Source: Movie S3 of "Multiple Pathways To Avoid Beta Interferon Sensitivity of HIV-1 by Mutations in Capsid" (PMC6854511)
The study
The authors infect Jurkat T cells with HIV-1 carrying different capsid sequences, with or without IFN-β, and compare early infection steps.

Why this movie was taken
It is an example from live imaging of single viral particles. The virus should be VSV-G-pseudotyped HIV-iGFP with capsid changes RGDA/Q112D (H87R, A88G, P90D, P93A, Q112D) plus Q4R; the frames do not label the virus, and IFN-β treatment is not stated. Green: fluid-phase GFP inside the virion, part of it within the core, used to read out fusion and core integrity. Red: tdTomato-Vpr, used to track particles. Gray: bright-field reference of cells. Fluorescence is a deconvolved z-projection (0.5 µm steps, 12 µm depth). Right: field of view with clock; a cyan circle appears to mark the tracked particle. Top left: mean intensity of each colour against time. Bottom left: particle crops (mixed, iGFP, tdTomato-Vpr). 8 frames, clock 01h:26m:59s to 02h:02m:00s, about 5 min apart. No scale bar.

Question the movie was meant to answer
Does the GFP signal of the tracked particle change over time, how, and when, relative to its tdTomato-Vpr signal?

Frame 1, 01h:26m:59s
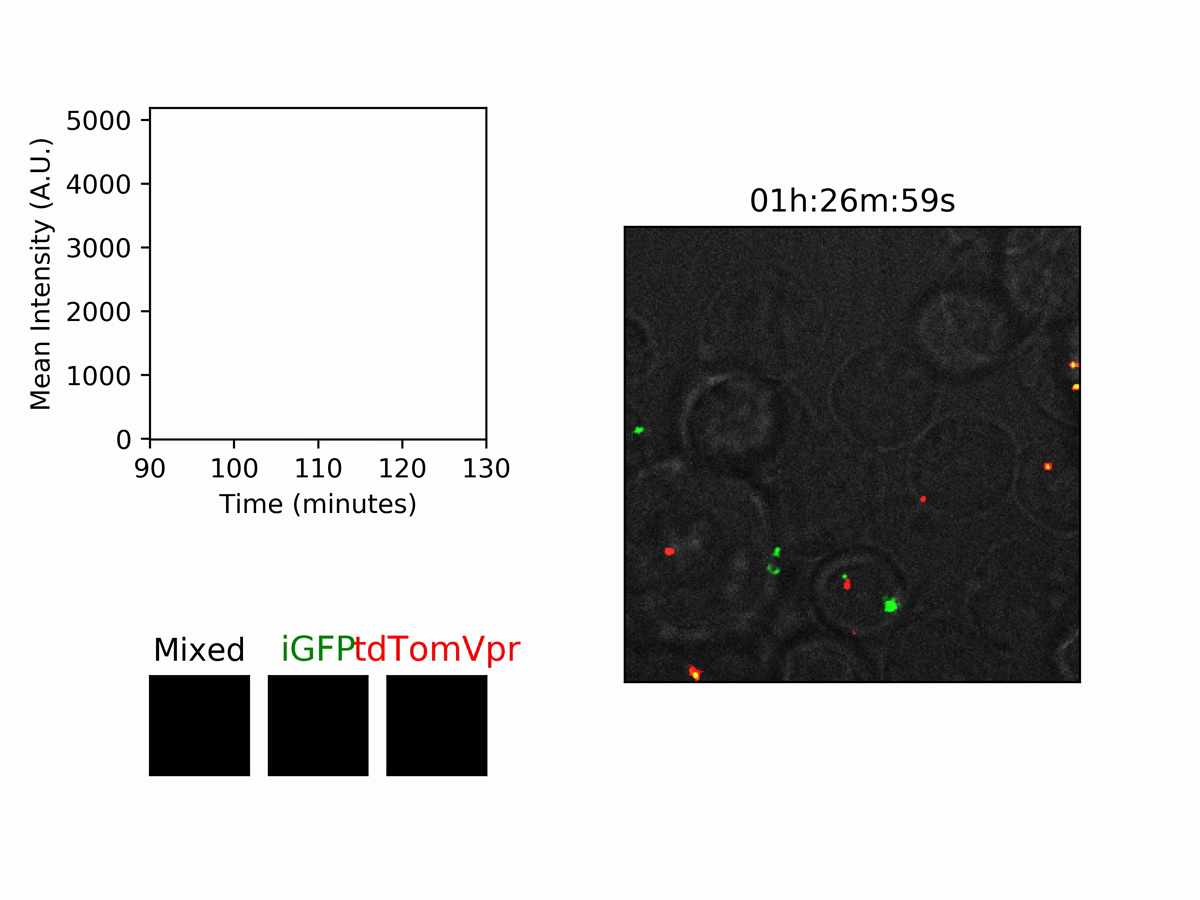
The system is early HIV-1 infection of Jurkat T cells, the rounded cells outlined in bright-field. From other work, VSV-G carries virions into endosomes, where acidification triggers membrane fusion and releases the conical capsid core into the cytoplasm. During maturation, protease frees GFP from Gag. Most of it stays in the fluid between envelope and core, while a small fraction is trapped inside the capsid. Fusion should therefore dump most of the GFP in one step, and a later loss of the remainder should mark the first breach of the capsid lattice. tdTomato-Vpr, partly retained with the core, keeps the particle trackable. The experiment asks when these steps occur for a capsid variant, presumably RGDA/Q112D plus Q4R.

At about 87 min on the clock, the particles are already a mixed population. Several at cell margins carry both markers, as expected if their fluid GFP is still enclosed. Others show only Vpr, including spots overlying cells; these may have fused and lost GFP, or may never have packaged enough to detect. GFP-only spots and a large GFP clump are probably particles lacking Vpr, aggregates or debris. A projection cannot separate internalised from surface-bound virions. No particle is being tracked yet, as the trace and crops are empty, so neither fusion nor core opening can be called.

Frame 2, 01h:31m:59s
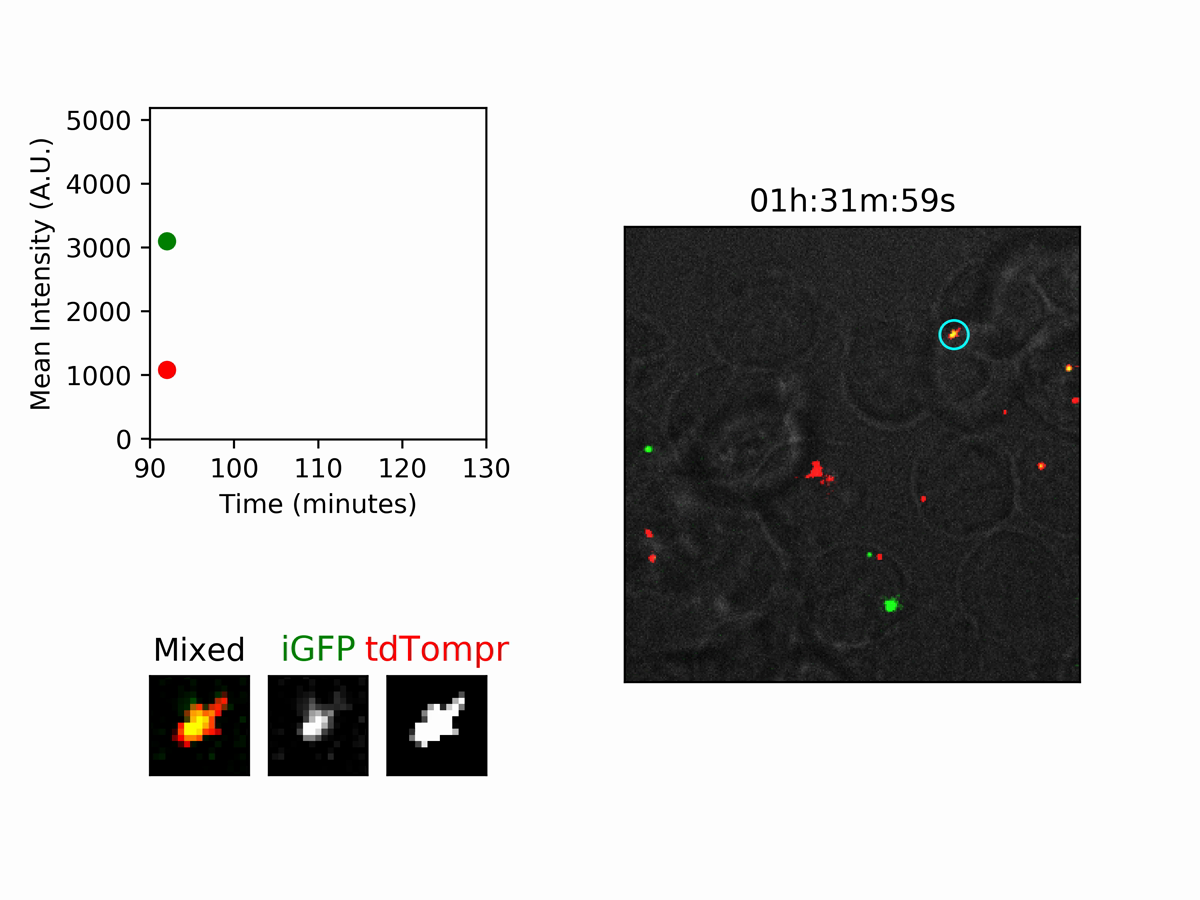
A virion carrying both markers is now associated with a T cell, overlying or touching its edge, and it becomes the tracked particle. None was visible there five minutes earlier, so it probably moved into the imaged volume with the medium or with the shifting cells. At about 92 min its mean iGFP is near 3,100 and its tdTomato-Vpr near 1,100, and the two signals overlap. It therefore still retains GFP behind at least one barrier, envelope or capsid. The simplest guess is an unfused virion, bound or in an endosome, but a single point cannot exclude fusion that has already left only core GFP. The two intensities are not molecule counts; what matters is how each changes from here.

Vpr extends as a tail where GFP is weak, which could mean a second, GFP-poor particle alongside or movement during the z-stack. Elsewhere, a Vpr-only cluster has appeared beside a cell, more likely an arriving aggregate than synchronous fusion.

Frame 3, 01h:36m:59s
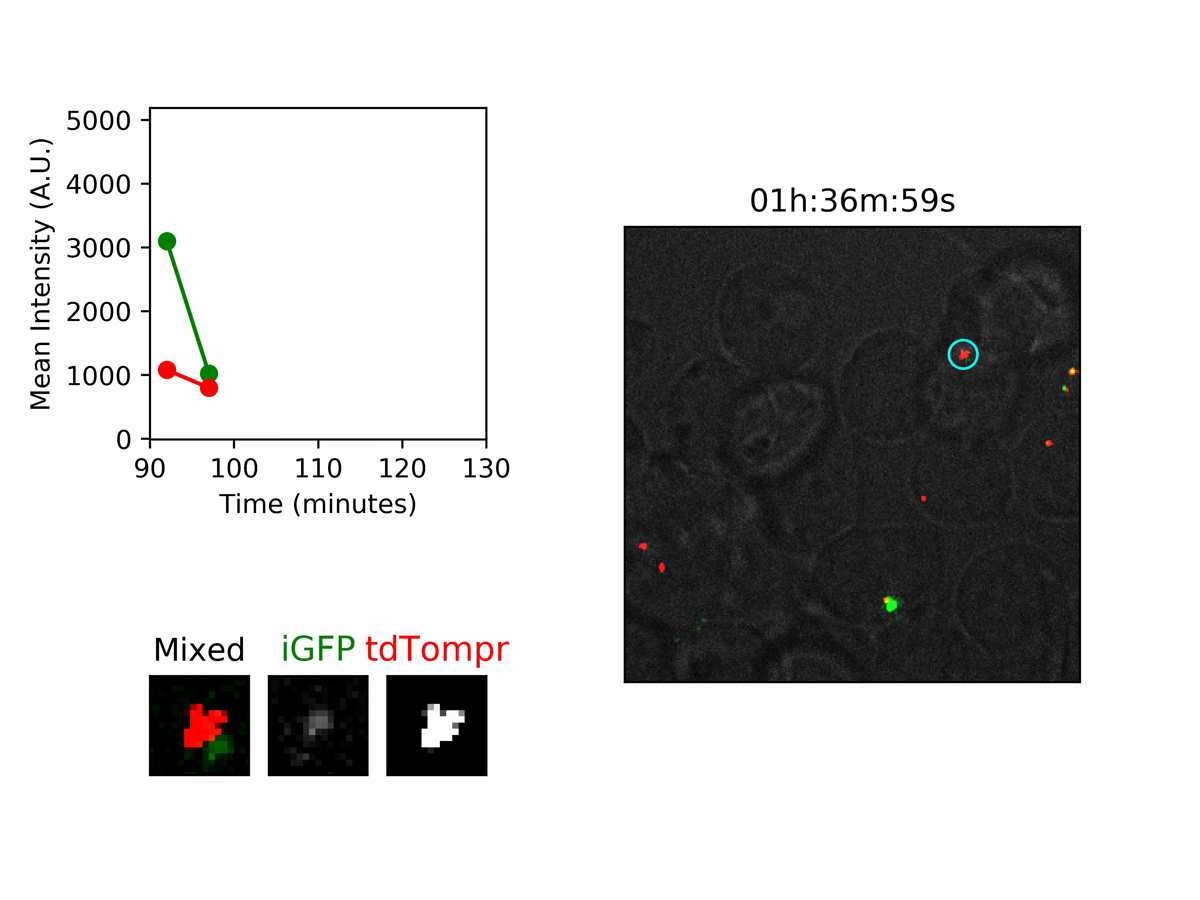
The tracked virion has probably fused with its host cell's membrane, most likely from an endosome, spilling its fluid GFP into the cytoplasm. Between 92 and 97 min, its mean iGFP falls by about two-thirds, from roughly 3,100 to 1,000, while tdTomato-Vpr falls only about a quarter, to 800. Drifting out of focus should dim both markers similarly, and another two-marker particle keeps its iGFP, so GFP was lost selectively here. Five-minute sampling cannot show whether the drop took seconds or minutes.

A faint GFP spot persists, which could be the fraction sealed inside an intact capsid. It lies partly beside Vpr, but similar offsets come and go around the tracked particle in the study's companion movies, so a particle moving between the two colour exposures is a likely reason, rather than separation of GFP from the core. Core retention is still unproven. Acid quenching of GFP in an unfused virion is another possibility, as is separation from a GFP-rich neighbour. A stable plateau followed by a second loss would favour fusion, then core opening.

The Vpr-only cluster has left its cell, supporting a mobile aggregate.

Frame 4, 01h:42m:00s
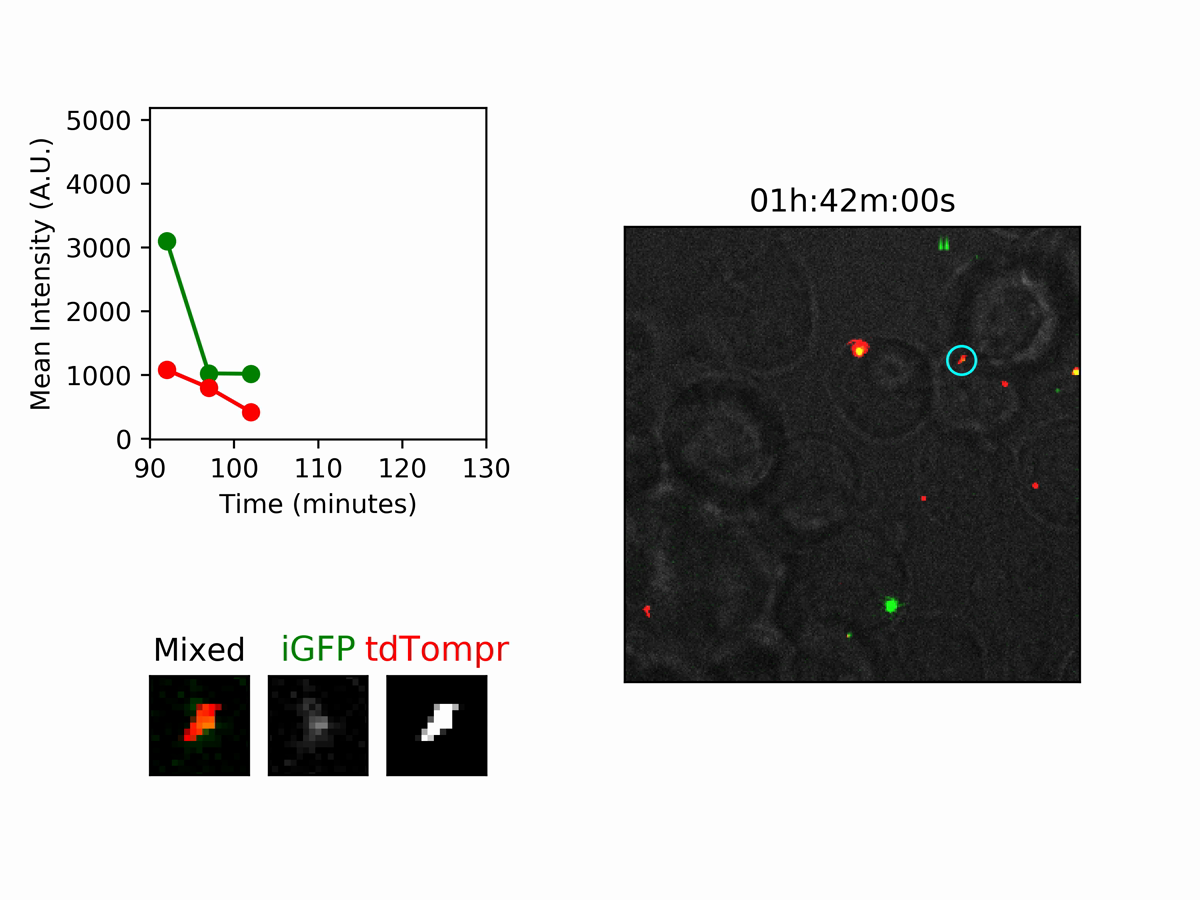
The tracked particle now behaves as expected for a fused virion whose capsid is still closed. Its mean iGFP holds near 1,000 from 97 to 102 min, so the large GFP loss stopped at a lower level, and a faint iGFP spot now overlaps Vpr. Two points make only a short plateau. A virion in a stably acidic endosome could also produce one, and so could a partly immature virion: in other work, iGFP left after partial release was traced to uncleaved Gag rather than to closed capsids (PMC3739801).

tdTomato-Vpr falls by about half, from 800 to 420, and its spot is smaller. In other cell types, tagged Vpr leaves the core gradually over minutes after fusion, with timing that does not depend on capsid stability (PMC4625717), so this loss fits fusion without any breach of the lattice. A stationary Vpr spot dims by only about 5% in the same interval, which argues against bleaching as the main cause; a Vpr-only neighbour moving away could contribute. Another Vpr-only spot now lies over the far side of the same host cell.

A second, untracked particle over another cell carried both markers from 87 to 97 min while its iGFP faded; only a Vpr spot is left over that cell now. If it is the same particle, it has lost its GFP and kept much of its Vpr, by fusion or by acid quenching. A bright cluster carrying both markers has appeared beside another cell, probably an arriving aggregate.

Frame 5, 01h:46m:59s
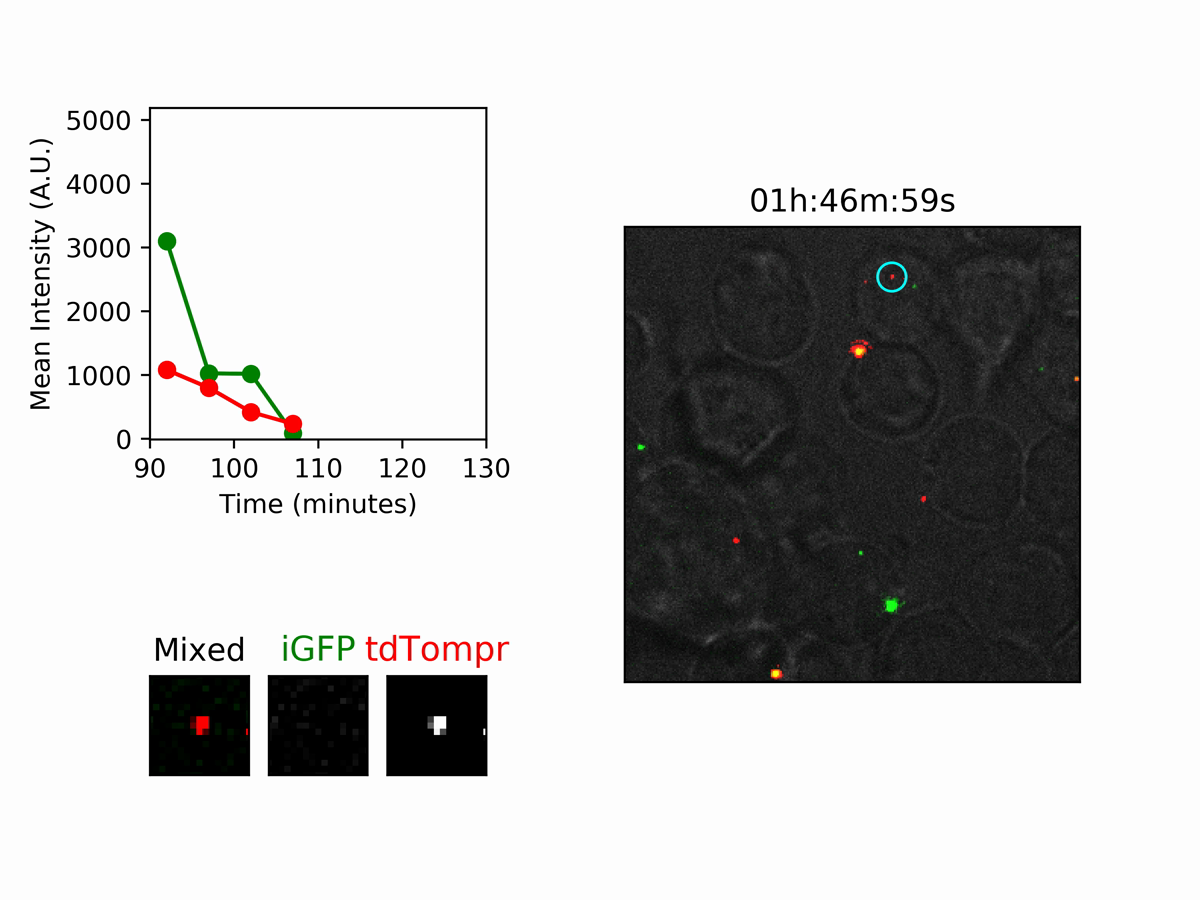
The tracked Vpr spot no longer carries residual GFP, the second step expected if the capsid lattice breaches and lets trapped GFP diffuse out. After the plateau near 1,000, mean iGFP drops to about 100 by 107 min and its crop shows only noise, which also means that the plateau stood well above background. tdTomato-Vpr falls less, from 420 to about 240, and remains a compact spot. If the first drop was fusion and this is the same particle, the core opened 5 to 15 min later. GFP loss would report the first breach, not complete uncoating, so CA and the viral genome could still be with the Vpr spot.

The bright two-marker cluster beside the neighbouring cell keeps its GFP, which argues against field-wide bleaching or defocus. Further acid quenching could still mimic the step. Identity is the greater concern. The tracked position shifts by about one cell diameter in five minutes, and the cell under it now holds two other Vpr spots. It also holds a GFP-only spot about as bright as the residual GFP five minutes earlier, lying a quarter of a cell diameter away and outside the crop. That spot could be an unrelated particle, or the residual GFP displaced from Vpr by rapid movement between colour exposures, so core opening is possible here but not secure.

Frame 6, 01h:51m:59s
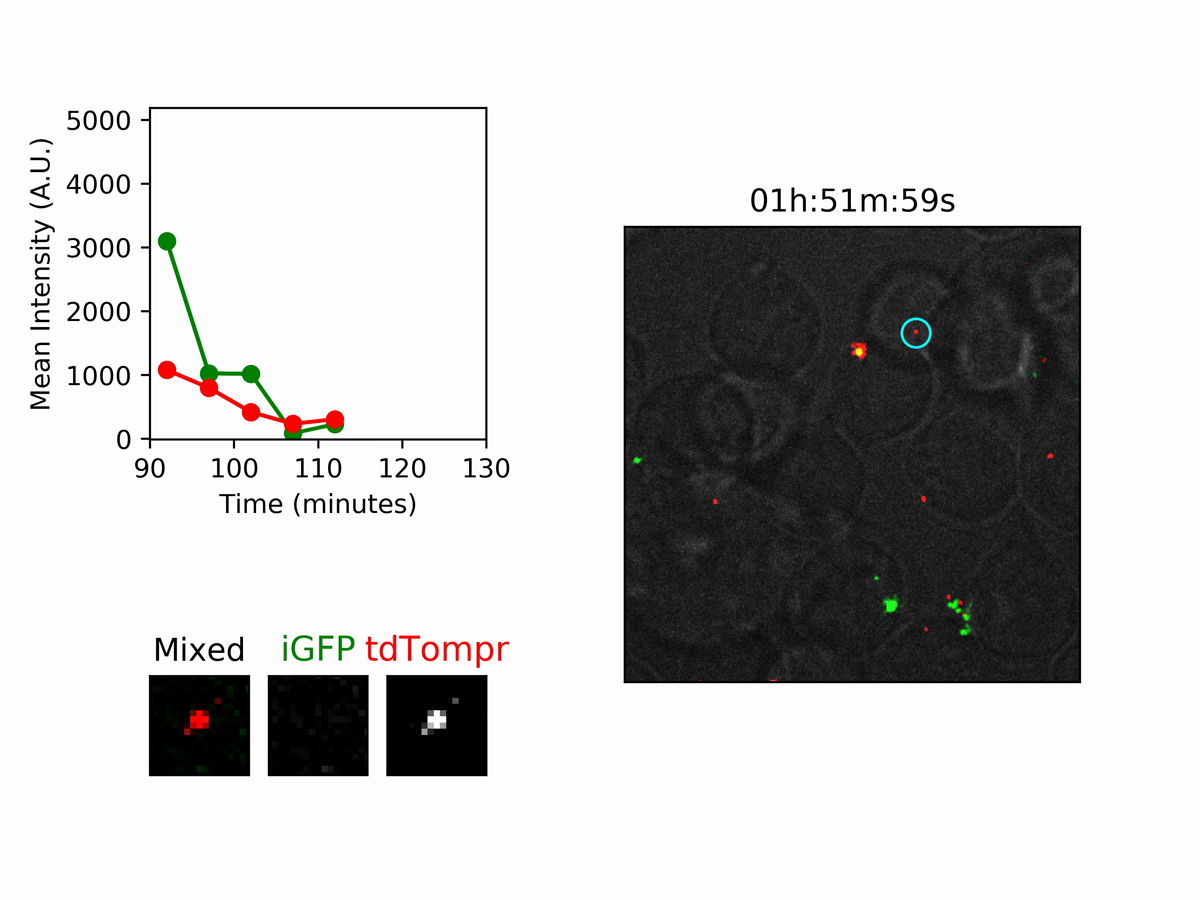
The viral complex stays free of detectable GFP while Vpr remains with it, as expected if its core has already opened. Mean iGFP reads about 230 at 112 min, up from roughly 100, but the iGFP crop still shows no spot over Vpr, so this is best read as background variation rather than GFP returning. In the study's companion movie, a particle likewise reads about 200 after its GFP spot has gone. A second low point makes a one-frame tracking or focus failure less likely.

tdTomato-Vpr stops falling, edging from about 240 to 310 in a compact spot. The remaining Vpr is therefore probably bound to the viral complex, with no sign that the complex dispersed.

The spot has moved by more than half a cell diameter, from one side of its cell to the border with a neighbouring cell, although that cell itself has shifted little. Rotation of the cell or transport inside it could do this, but so could a swap of particles, since the two neighbouring Vpr spots are no longer evident. A GFP-only spot still lies in the same cell about as far from Vpr as before, now much fainter. If it is the former residual pool, GFP loss is only now nearing completion. Elsewhere, a group of mostly separate GFP and Vpr spots has appeared, probably an arriving aggregate.

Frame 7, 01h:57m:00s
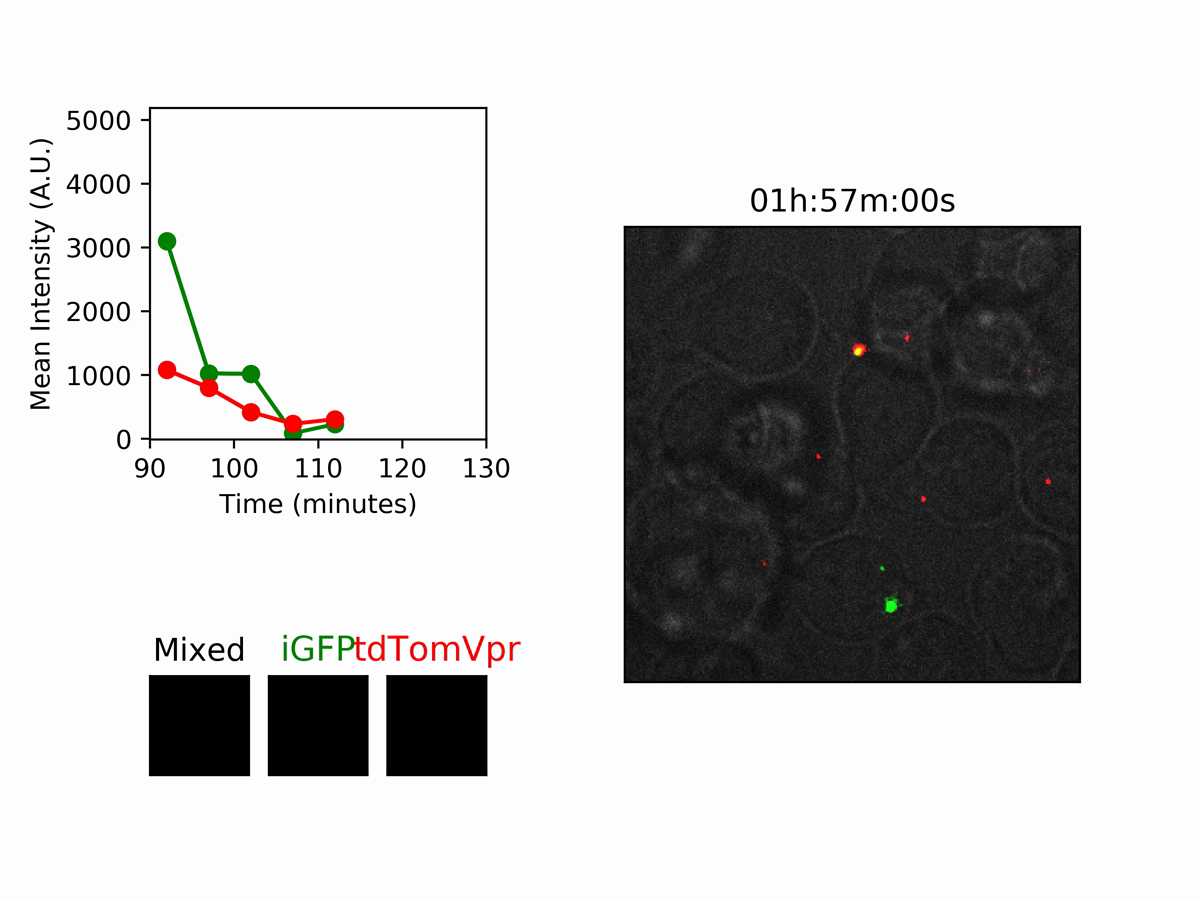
The viral complex is not measured at this time point: the trace gains no new value at 117 min and the crops are blank, so this is a gap in tracking, not evidence that Vpr was lost or that the complex broke down. A Vpr-only spot remains near the last tracked position, over the same cell. It is probably the same GFP-empty complex, which would mean that Vpr stays associated at least 10 min after GFP was last seen with it, but without a tracked link it could be a neighbour. The faint GFP-only spot that lay in this cell is no longer visible, so if it was the former residual pool, that pool has now gone too.

The cells have shifted and changed outline, which may explain why the link was lost. The two-marker cluster beside that cell still holds both signals, so the field has not lost GFP generally. It has kept its position since it appeared while its neighbour moved, so it is probably stuck to the glass. Another Vpr-only spot has not moved at all since the start although cells shift around it, so it too is probably stuck to the glass rather than internalised. The mixed group of GFP and Vpr spots has gone, supporting a loose, mobile aggregate.

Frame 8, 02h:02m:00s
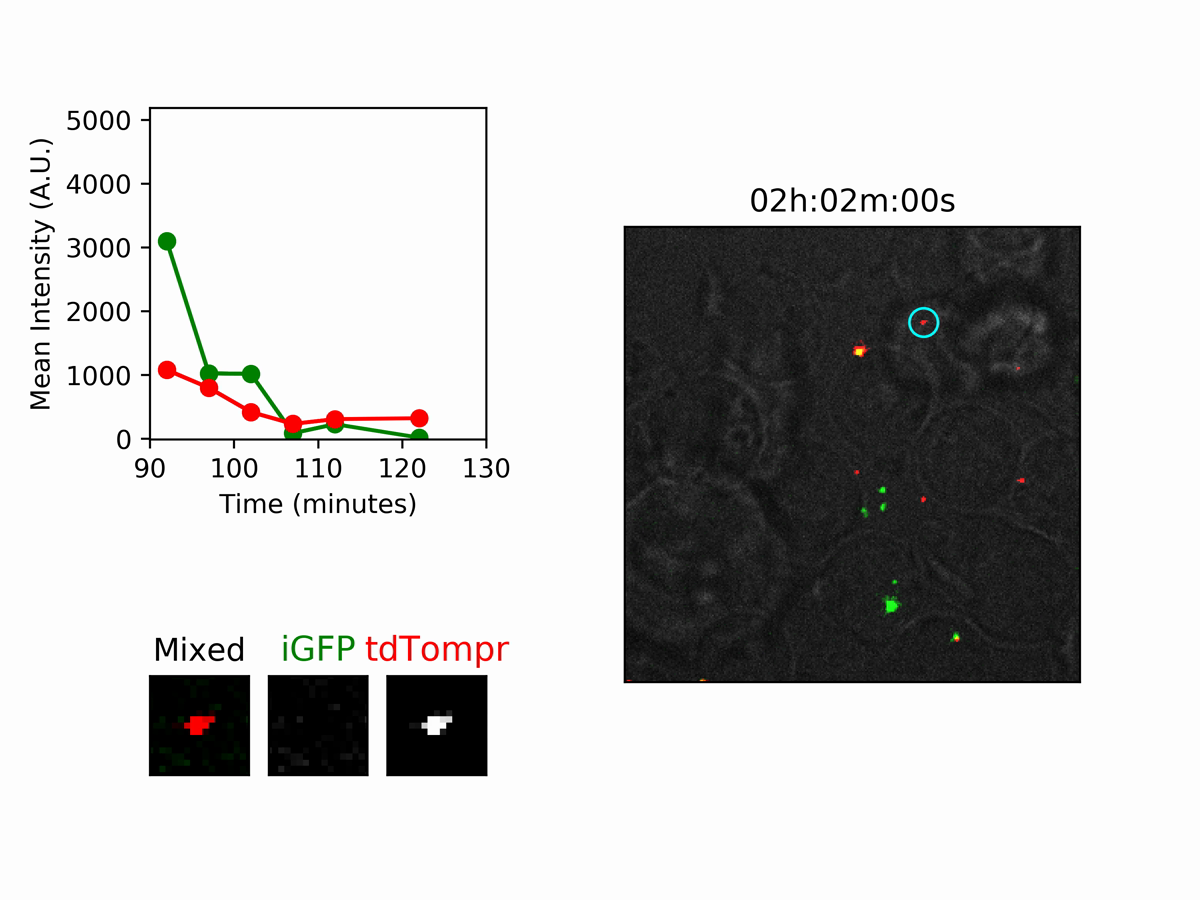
The tracked viral complex still holds Vpr about 15 min after it was first seen without GFP, as expected for a core that has breached but not dispersed. Tracking resumes at 122 min. Mean iGFP is now near zero with no spot in its crop or elsewhere in the cell, which supports reading the small rise at 112 min as background. tdTomato-Vpr holds near 330 in a compact spot, close to the untracked Vpr spot seen over the same cell five minutes earlier.

Overall, iGFP fell in two steps, between 92 and 97 min and between 102 and 107 min, while Vpr declined more gradually and then levelled off. This fits fusion followed by core opening roughly 5 to 15 min later. The first step is the firmer one, because the particle barely moved across it. The second coincides with the large shift before 107 min, when other Vpr spots and a GFP-only spot lay nearby, so a particle swap or a displaced GFP pool could have made it. In the latter case the residual GFP was lost later, by 117 min. Acid quenching also remains possible, and one particle cannot show an effect of capsid sequence or IFN-β.

